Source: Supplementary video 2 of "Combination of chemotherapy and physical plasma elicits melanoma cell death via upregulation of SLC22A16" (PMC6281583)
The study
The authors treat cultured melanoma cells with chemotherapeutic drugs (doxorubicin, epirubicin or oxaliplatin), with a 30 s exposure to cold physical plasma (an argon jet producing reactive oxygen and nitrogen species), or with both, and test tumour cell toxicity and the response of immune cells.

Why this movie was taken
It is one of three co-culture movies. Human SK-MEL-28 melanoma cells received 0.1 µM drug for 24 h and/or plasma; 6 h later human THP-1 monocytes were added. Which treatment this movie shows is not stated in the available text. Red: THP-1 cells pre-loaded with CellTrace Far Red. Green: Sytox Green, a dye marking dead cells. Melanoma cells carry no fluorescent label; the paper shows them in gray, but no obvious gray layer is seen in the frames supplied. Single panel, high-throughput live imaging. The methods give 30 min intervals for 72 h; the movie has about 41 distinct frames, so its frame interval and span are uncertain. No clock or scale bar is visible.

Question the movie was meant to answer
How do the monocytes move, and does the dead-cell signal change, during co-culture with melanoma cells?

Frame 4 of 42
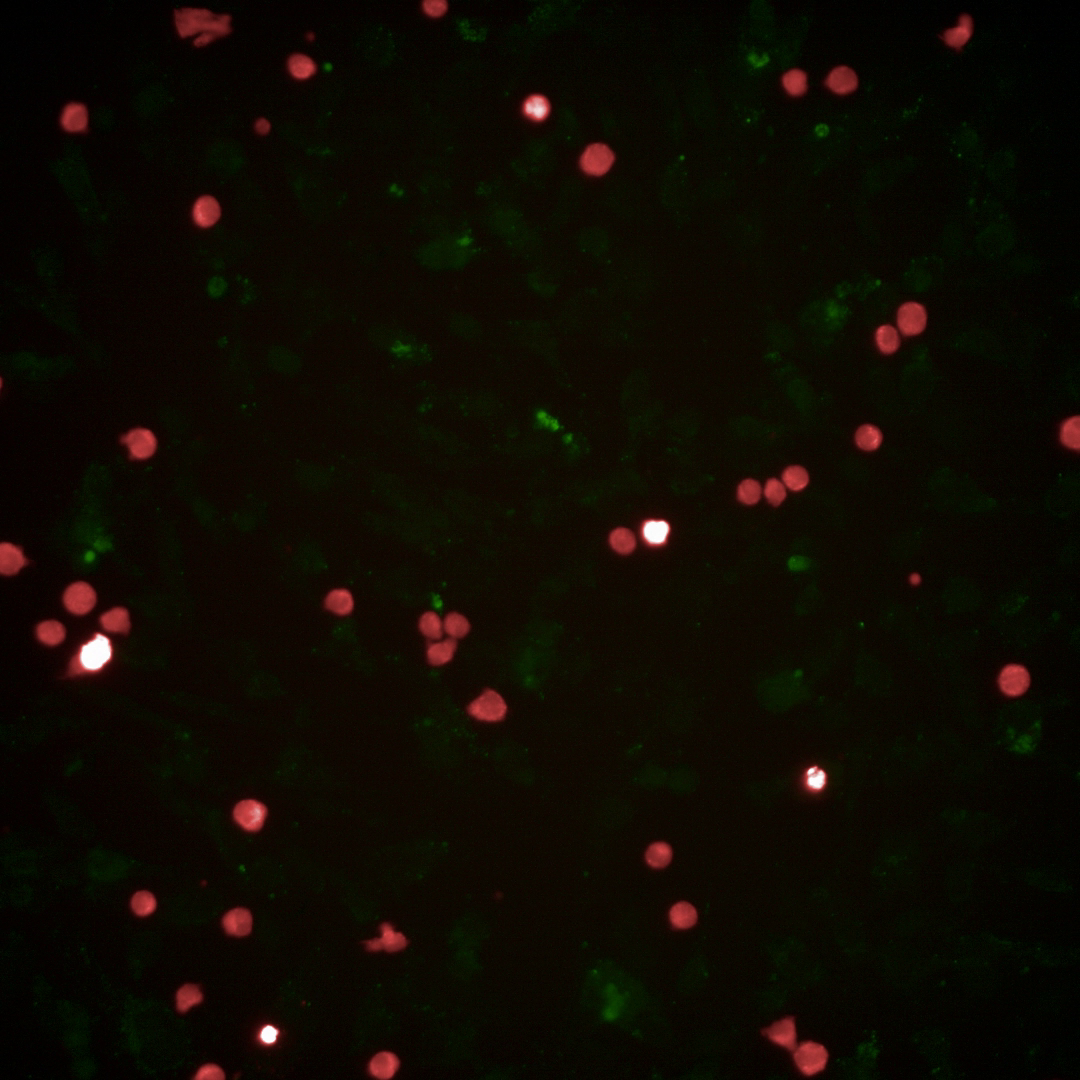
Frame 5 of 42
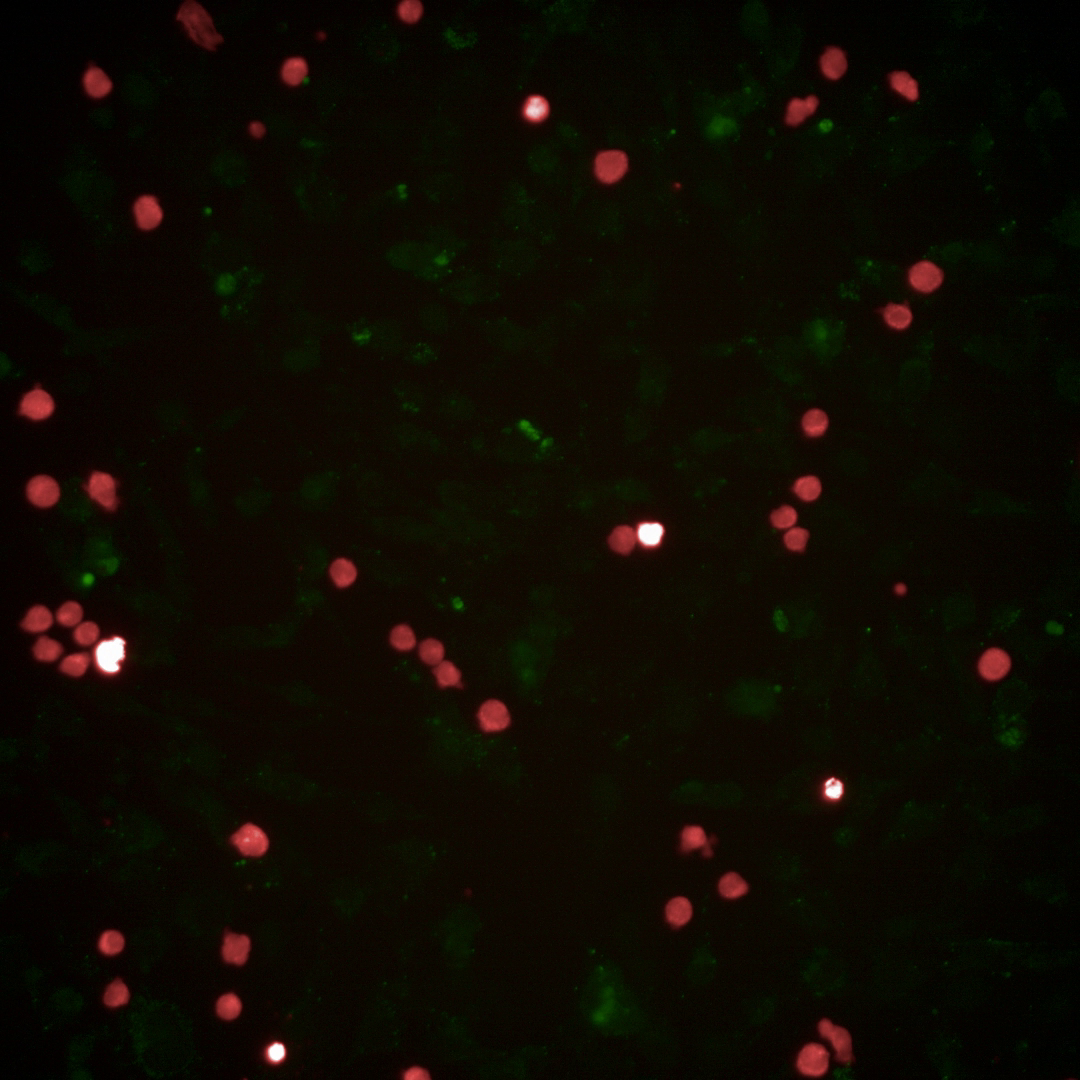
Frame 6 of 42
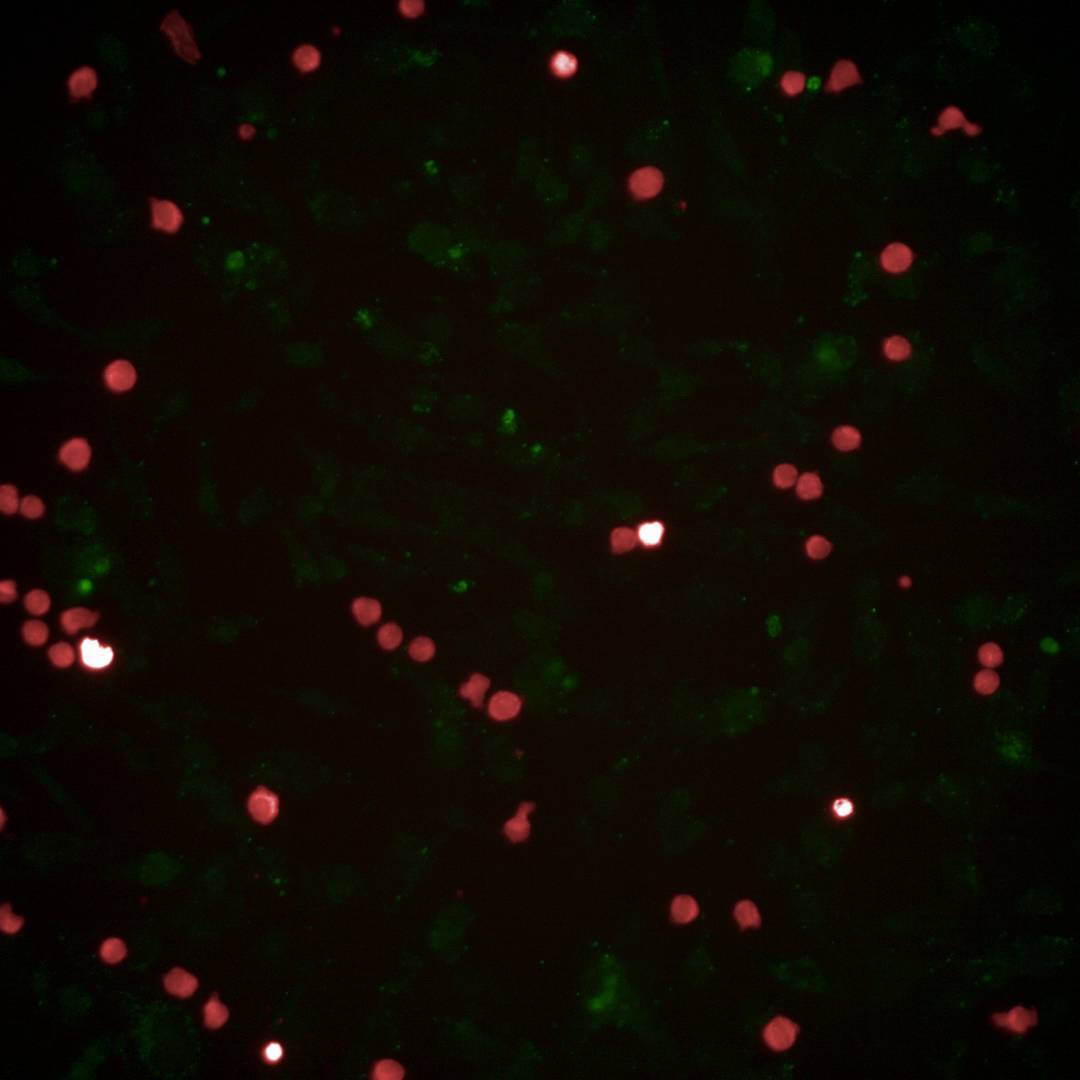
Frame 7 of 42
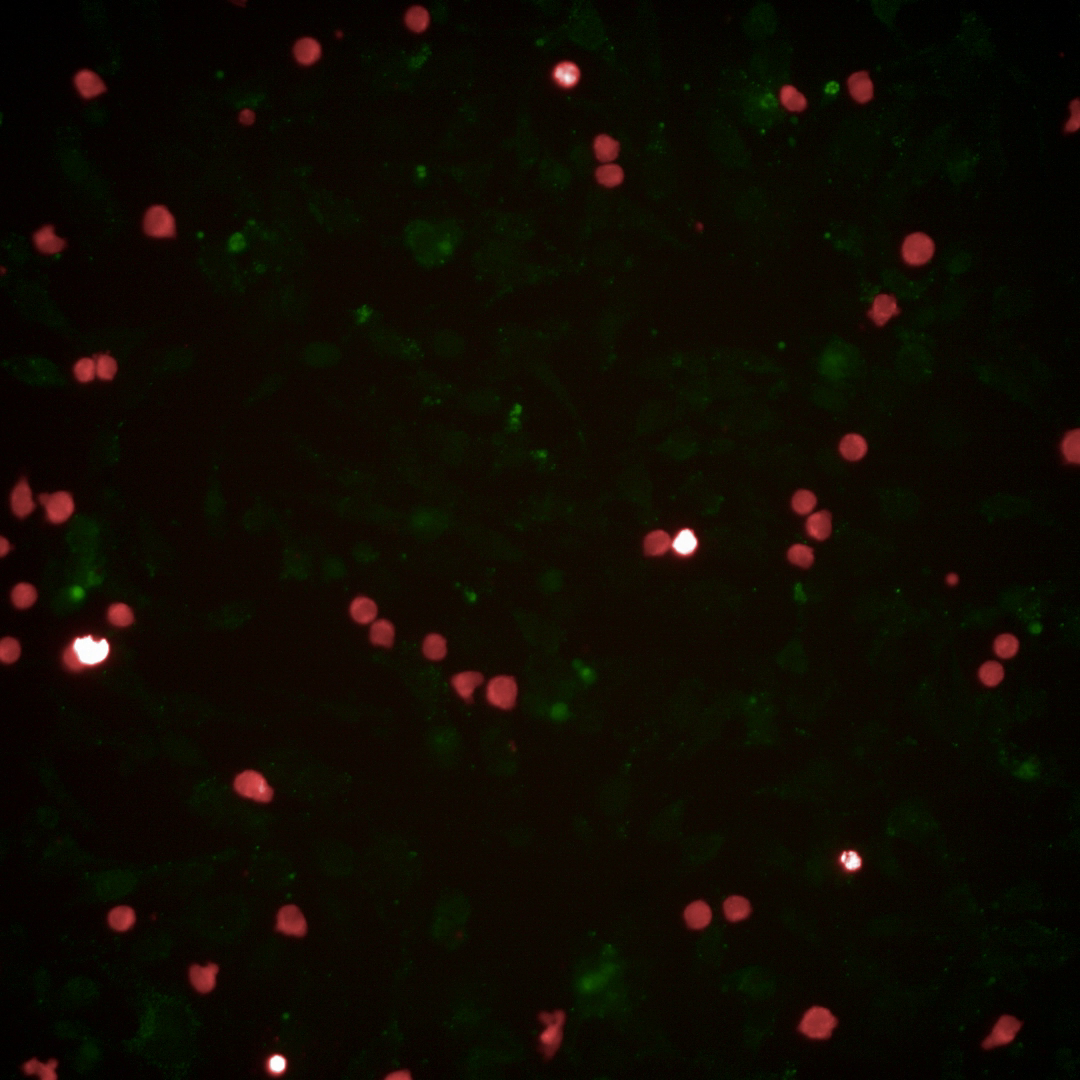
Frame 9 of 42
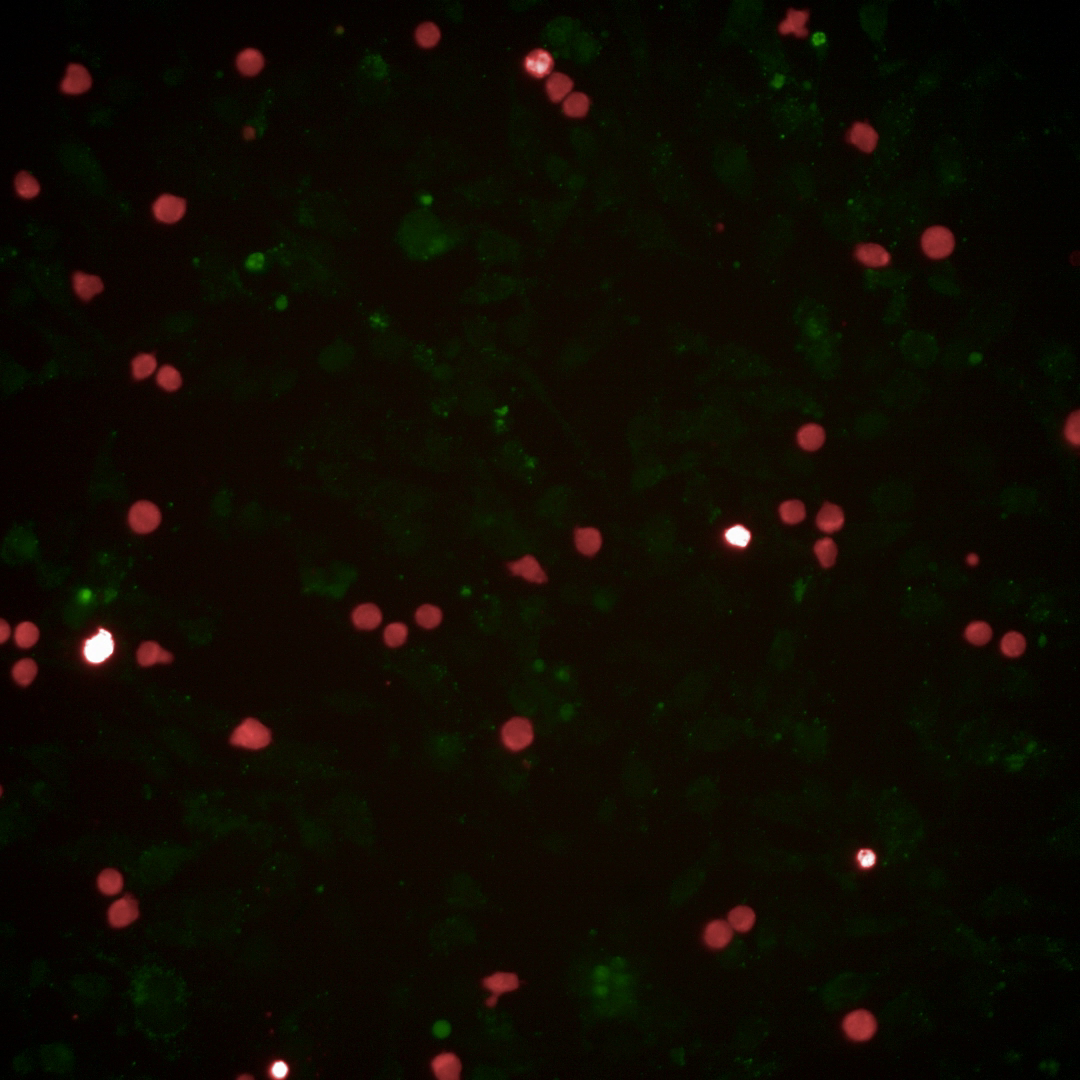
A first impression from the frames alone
Monocyte number rises while total labelled area stays almost flat, suggesting size-reducing divisions. Earlier counts went from about 44-50 labelled cells to about 75, while median cell area fell by about 40%. The product is nearly constant. Late cells do look uniformly smaller, and large spheres repeatedly give way to small pairs that do not visibly regain parental size. Known: steadily growing cells roughly double in size between divisions. Inference: the monocytes may keep dividing with little regrowth, because of nutrient depletion, stress from the treated melanoma cells or light, or because they started oversized after labelling or crowding. CellTrace dimming could shrink segmented area, and immigration could add small cells.

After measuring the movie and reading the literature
Monocytes multiply while the average cell gets smaller
In all three movies the labelled monocytes become about 1.7 times as many while the average cell's estimated volume falls by about a quarter and dividing cells get smaller, but much of the reported 40% shrinkage, and the flat total area, come from the dye fading.

THP-1 monocytes in this movie multiply, and the average cell becomes smaller, but less than reported. The claimed 40% loss of area with flat total area is what one fixed threshold gives while CellTrace fades 2.4-fold. With each cell outlined at half its own brightness, median area falls 18%, number rises from 43 to 73, and the volume proxy rises about 1.2-fold. Dimming and focus controls do not alter this.

The remaining fall is seen in 3 of 3 movies: volume per cell ends at 0.72, 0.76 and 0.77 of its start. Division itself is plain. I inspected all 26 clean events in this movie; each fits a round mother giving two cells, about six less certain because of neighbours. Daughters together keep the mother's volume (0.99; 0.98 over all 30 unfiltered calls) and dye (1.09). In the second half, 16 of 16 mothers are below the first-half median, and 8 of 9 and 3 of 4 in the other movies, where the trend weakens without filtering.

Why cells shrink is not settled. Tracks of non-dividing cells grow more slowly in the second half in 3 of 3 movies, also when only larger cells are compared. That suggests growth falling behind division as an unfed culture ages. But the summed volume of the field slows clearly in 0 of 3 movies, and size per cell levels off in the last third. These results fit equally a population that starts oversized and settles. Track selection and cells crossing the field edge could cause the disagreement. I give culture ageing about 45% and settling from an oversized start about 30%.

The first reader's idea of continued division with little regrowth is only partly supported. Daughter segments do grow slowly, but a few regrew by 23-38%, and 0 of 168 segments could be followed to a second division. Evaporation, light, dye and melanoma factors are untested: no movie is an identified control and the frame interval is unknown.

The paper's figures for this experiment show melanoma death and monocyte movement, not monocyte number or size. The nearest paper opened reports that undiluted, overcrowded cells lose volume, and U937 cells can proliferate while smaller under rapamycin. What is left as new is a filmed case in THP-1. The practical point is a caution: within these movies a dead-cell ratio per monocyte has a denominator that grows about 1.7-fold.

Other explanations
1. Initially oversized cells (labelling, handling or lag) relaxing to a smaller steady size, about 30%. FOR: volume per cell drops and then levels off in 3 of 3 movies, and field-level volume growth does not slow. AGAINST: early mothers (796 px) and daughters (506 px) already span a normal twofold cycle; track growth slows. Cannot be excluded.
2. Evaporation/osmotic shrinkage, about 8%. FOR: track growth slightly negative late in video 1 (-0.0046, CI includes 0). AGAINST: positive in the main movie. No dry mass, so untested.
3. Light or dye toxicity, about 7%. Untested, no control.
4. Fading artefact explaining everything, about 3%: it reproduces the fixed-threshold result but not the half-maximum fall.
5. Cells entering or leaving the field, about 5%: 26 clean divisions against a net gain of about 30 fit division, but early totals in the main movie fluctuate, and flow is not measured.
6. A specific effect of treated melanoma cells, about 2%: treatment of each movie is not stated.

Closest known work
Nearest: PMC524481 (opened, passages), a commentary reporting from Conlon & Raff that cells overcrowded by not being diluted back decrease their volume, and arguing that slower growth gives smaller cells. Same: mean size falls in an undiluted culture. Differs: rat Schwann cells, bulk measurements; original data not opened. Left as new: only the filmed instance in THP-1, with mother and daughter sizes.
PMC4648964 (opened, passages): U937 monocytic leukaemia cells proliferate under low-dose rapamycin and lose up to about 30% volume at higher doses. Drug-imposed.
PMC2749834 (opened, passages): c-Myc CHO cells, >70% more cells at 36% smaller volume, similar biomass. Engineered line.
PMC9324792 (opened, passages): dense THP-1 keep proliferating; no size result in the passages.
PMC5567331 (opened, passages): serum-starved fibroblasts, size and division history; not a size decline.
PMC5656727 (search abstract only): CHO cells enlarge after division stops, the opposite.
PMC12974516 (search abstract only): leukaemia mass lineages.

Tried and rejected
Fixed-threshold areas: rejected, follow dye brightness. Focus drift: rejected. Repeated frames: only frame 42. Two-division lineages with gap-closing: failed. My first statement that growth slowing was the shown cause is withdrawn, because field-level volume growth does not slow. Falling division rate in videos 1 and 3 (clean events per cell-frame 0.0136 to 0.0040; 0.0154 to 0.0022) is not relied on, as fading may hide late divisions, though net count growth falls too; in the main movie neither falls. Nine literature searches found no report of THP-1 mother size decline.

